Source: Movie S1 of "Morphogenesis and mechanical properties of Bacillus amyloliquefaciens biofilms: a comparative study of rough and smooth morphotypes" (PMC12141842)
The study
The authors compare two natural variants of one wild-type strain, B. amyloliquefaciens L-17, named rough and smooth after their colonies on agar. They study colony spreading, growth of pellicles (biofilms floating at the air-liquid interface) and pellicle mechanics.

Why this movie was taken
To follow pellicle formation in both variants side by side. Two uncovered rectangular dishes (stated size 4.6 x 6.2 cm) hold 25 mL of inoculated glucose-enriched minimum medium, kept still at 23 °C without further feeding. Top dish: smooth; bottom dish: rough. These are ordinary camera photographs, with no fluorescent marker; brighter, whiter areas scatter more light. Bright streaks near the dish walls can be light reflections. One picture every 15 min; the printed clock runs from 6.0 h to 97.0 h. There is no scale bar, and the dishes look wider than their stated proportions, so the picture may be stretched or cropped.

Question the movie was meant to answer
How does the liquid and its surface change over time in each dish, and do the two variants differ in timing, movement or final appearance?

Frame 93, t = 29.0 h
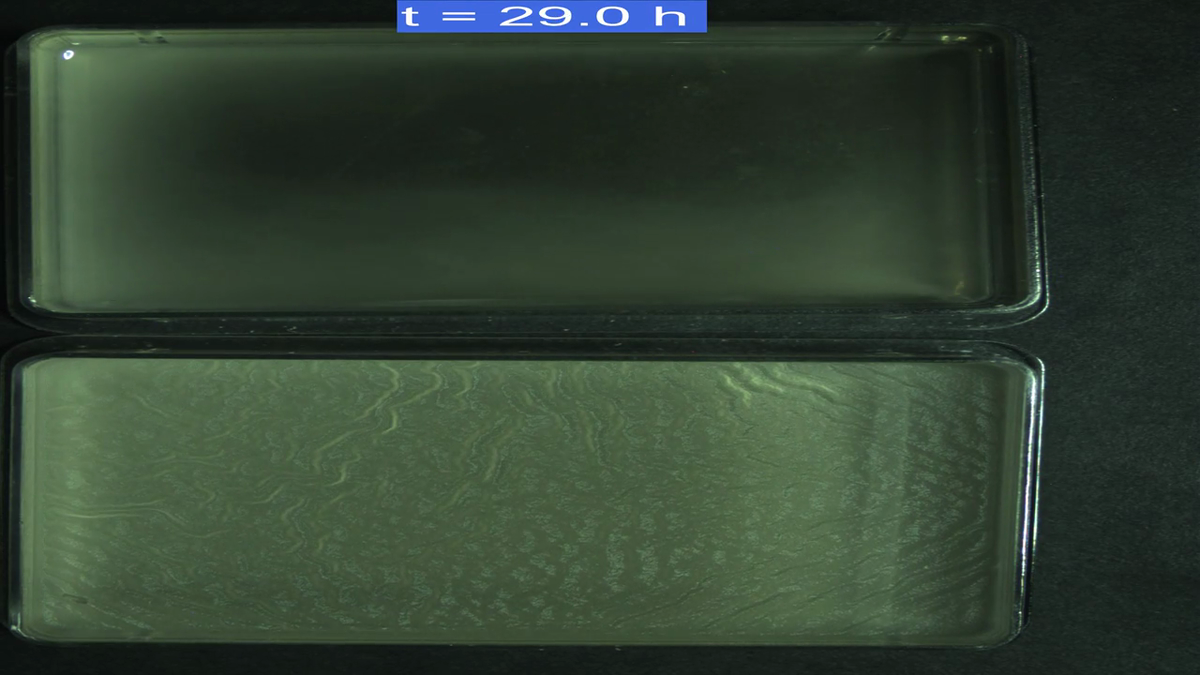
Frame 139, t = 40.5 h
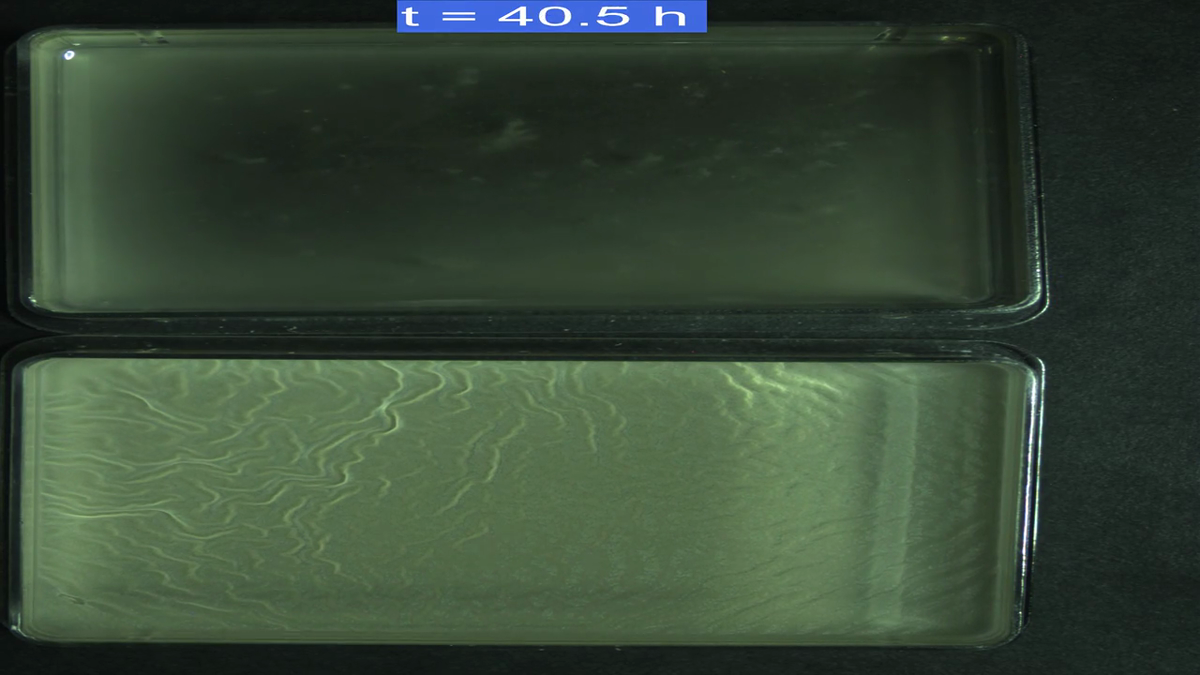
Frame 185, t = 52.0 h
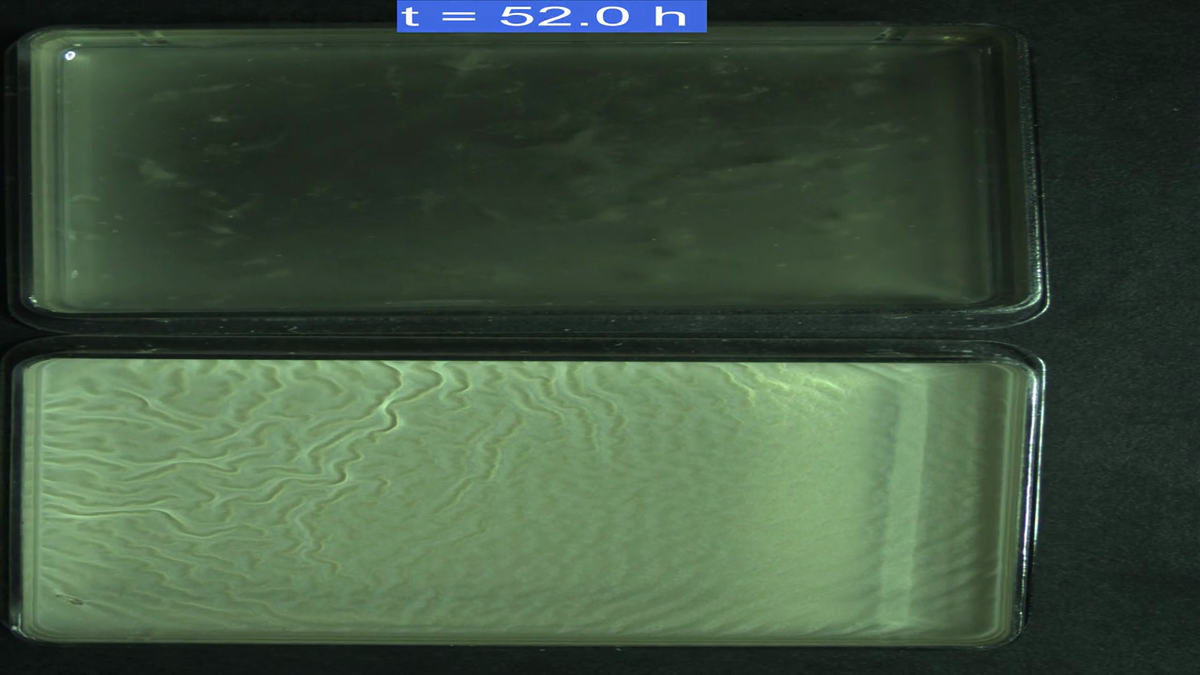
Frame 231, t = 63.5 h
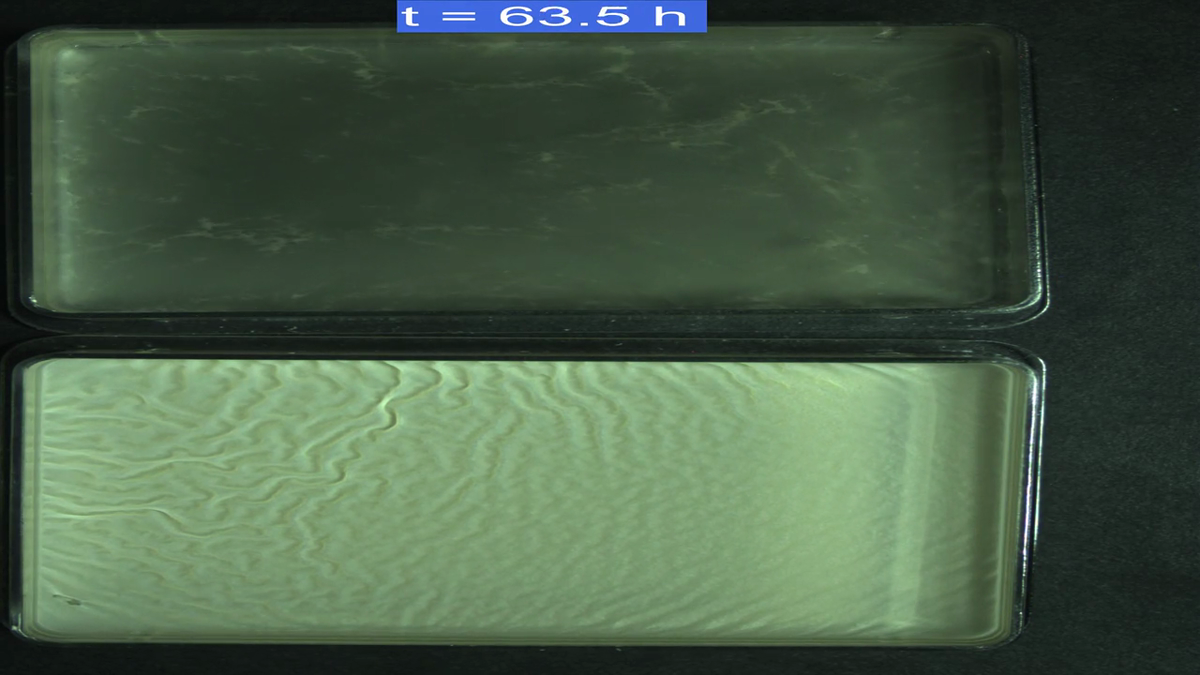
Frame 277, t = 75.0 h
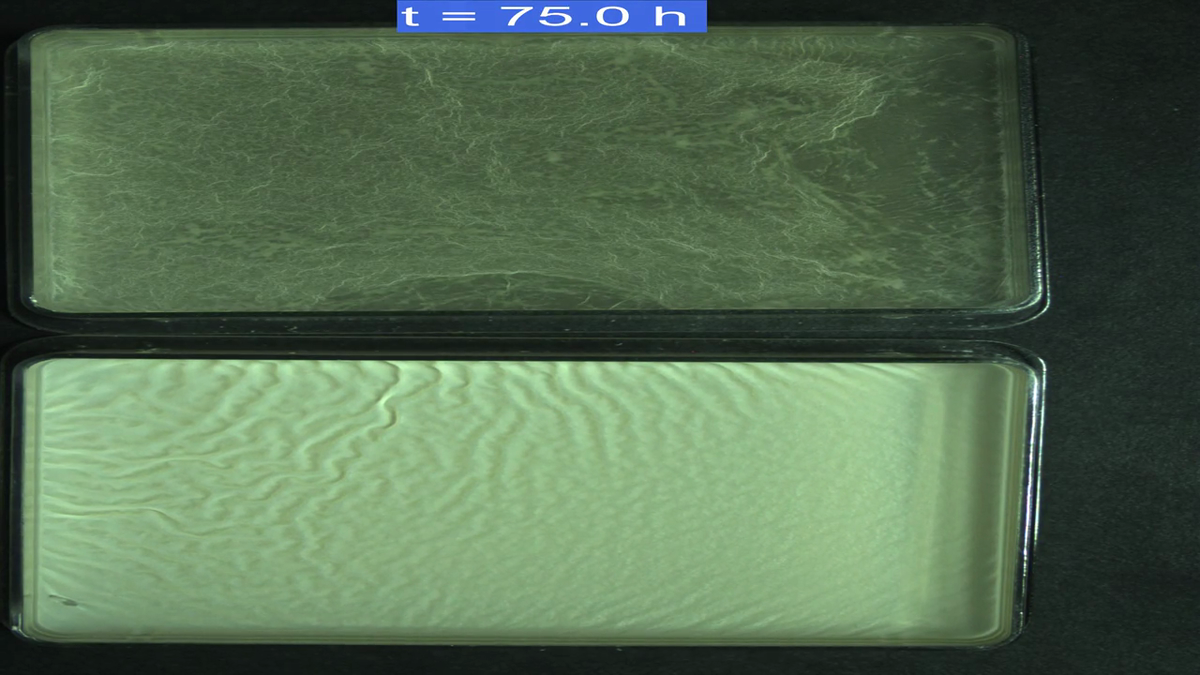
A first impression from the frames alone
Smooth material spreads outward, speeds up, then stops just before the first creases. Frames: aggregates and wisps move outward from about 42 h, fastest near 58-60 h (notes: about 3% of dish length per hour). They slow and nearly stop by 68-70 h, and fine grain appears almost everywhere only at about 70-71 h. Inference: the interface changes from mobile to jammed once a film links the walls, and continued growth then compresses it. The acceleration is unexplained; steady evaporative convection alone would not obviously speed up at 58-60 h. A rising surfactant gradient (Bacillus of this group are known to make surfactin) or an expanding film are candidates. No similar spreading is visible in the rough dish before it buckles.

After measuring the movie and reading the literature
Floating film spreads faster, then stops and creases
In one dish of the smooth bacterial variant, floating material spreads towards all the walls, speeds up until about 60 hours, nearly stops by about 67 hours and then creases; the source paper already reports this expansion phase, though not how its speed changes.

In the one smooth dish filmed, aggregates and strands spread from a still zone left of centre towards both ends and both long walls. From 53.5 to 59.5 h, 309 of 312 moving features went outward along the dish and 235 of 240 outward across it. The motion is real: no duplicate frames, almost no drift, a synthetic stretch recovered, and a still mature rough film at the same hour.

It does speed up. Stretch per axis rises from under 1 %/h at 41-42 h to about 6.5-7.3 %/h along and 4.5-5.4 %/h across the dish near 59.5 h, then falls to 0.3-0.6 %/h by 67 h. Retained landmarks give the same peak time with lower rates. Whether the rise is exponential or linear cannot be decided. Dish-wide grain follows at 70-72 h, but wrinkles at the upper right wall begin near 67 h while weak expansion persists.

One part of the claim is wrong. The rough film also moves outward, at about 1 %/h per axis near 22.5 h, and wrinkles while still expanding. Stopping is therefore not required for creasing.

The best reading is a growing film that first gains area and escapes over the meniscus, then thickens and buckles when escape no longer keeps up. Cracked sheets on the left meniscus, brightness that climbs only after spreading, and landmark contrast that rises during the fastest stretching (for landmarks selected late) favour it. Against it, material converged before the right wall from 43 to 57 h, and fine background texture dipped at peak stretch. A surfactant gradient may help or dominate. Depth, surface tension and surfactant were not measured, so the cause of both the acceleration and the stop is untested.

The source paper already holds the core: an expansion phase from 41 to 69 h, 0.9 and 1.8 mm/h plotted in Fig. 4, rough movement at 0.25 mm/h, wall climbing, a surfactant hypothesis, and compressive stress linked to the expansion. In B. subtilis, a pellicle that climbs the wall, slows, stops and then wrinkles is published. What remains is a time course of speed and a convergence before one wall, in a single dish: a refinement of a reported result.

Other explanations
1. Surfactant gradient as main driver, pulling a weakly growing film outward and up the wall: about 25%, not exclusive with the above. For: B. subtilis pellicles climb at 1.3 mm/h, ascribed to surfactin; surfactant corner flows run at 0.6-1.3 mm/h; background texture dips at peak stretch. Against: mean brightness does not fall and landmark contrast rises (with selection bias). No surfactant measurement exists for this movie.
2. Evaporation-driven or bioconvective surface flow: about 8%. For: convergence before the right wall until about 57 h could mark a downwelling. Against: nothing known to change in conditions explains the speed-up of several-fold to tenfold; strands freeze in place afterwards.
3. Deep strands moving beneath an already still surface: under 5%. The same strands slow continuously into the landmarks of the final film; no clear crossing of fast and slow lines. Depth itself is not measured.
4. Drift, refocus or splice: excluded for the spreading.

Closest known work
Nearest: PMC12141842 (source, opened): same event, same movie, same surfactant and confinement ideas. New beyond it: only the speed-time course and the convergence before the right wall, in one dish.
PMC6499031 (Lee 2019, B. subtilis; opened at passages): pellicle climbs the wall at 1.3 mm/h, slows to 0.3 mm/h, stops, then wrinkles at about 49 h; surfactin invoked. Same order; side view, no in-plane flow map.
PMC8157956 (Vibrio cholerae; opened at passages): confluence, wall confinement, compressive wrinkling; no centimetre-scale outward flow in the passages read.
PMC9005697 (opened at passages): B. subtilis pellicle climbs well walls; constrained expansion gives wrinkles.
PMC9603562 (opened at passages): surfactant-driven climbing at 0.6-1.3 mm/h; different geometry.
PMC11754971 (opened at passages): surfactin speeds pellicle development; no spreading passage returned.
Trejo 2013, Angelini 2009 and Douarche 2015: cited by these papers, not opened.

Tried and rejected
First PIV pass and first quiver plots used crops with static dish wall; replaced by a check. An exponential rise was dropped after the moving-feature test. Looked for two crossing layers in kymographs: mostly convergence, no clear crossing, so no depth claim. Early retained-landmark fits (n=10) may include static marks and are not used. Equating the rise with exponential cell growth was rejected: steady exponential area growth gives a constant, not rising, stretch rate.

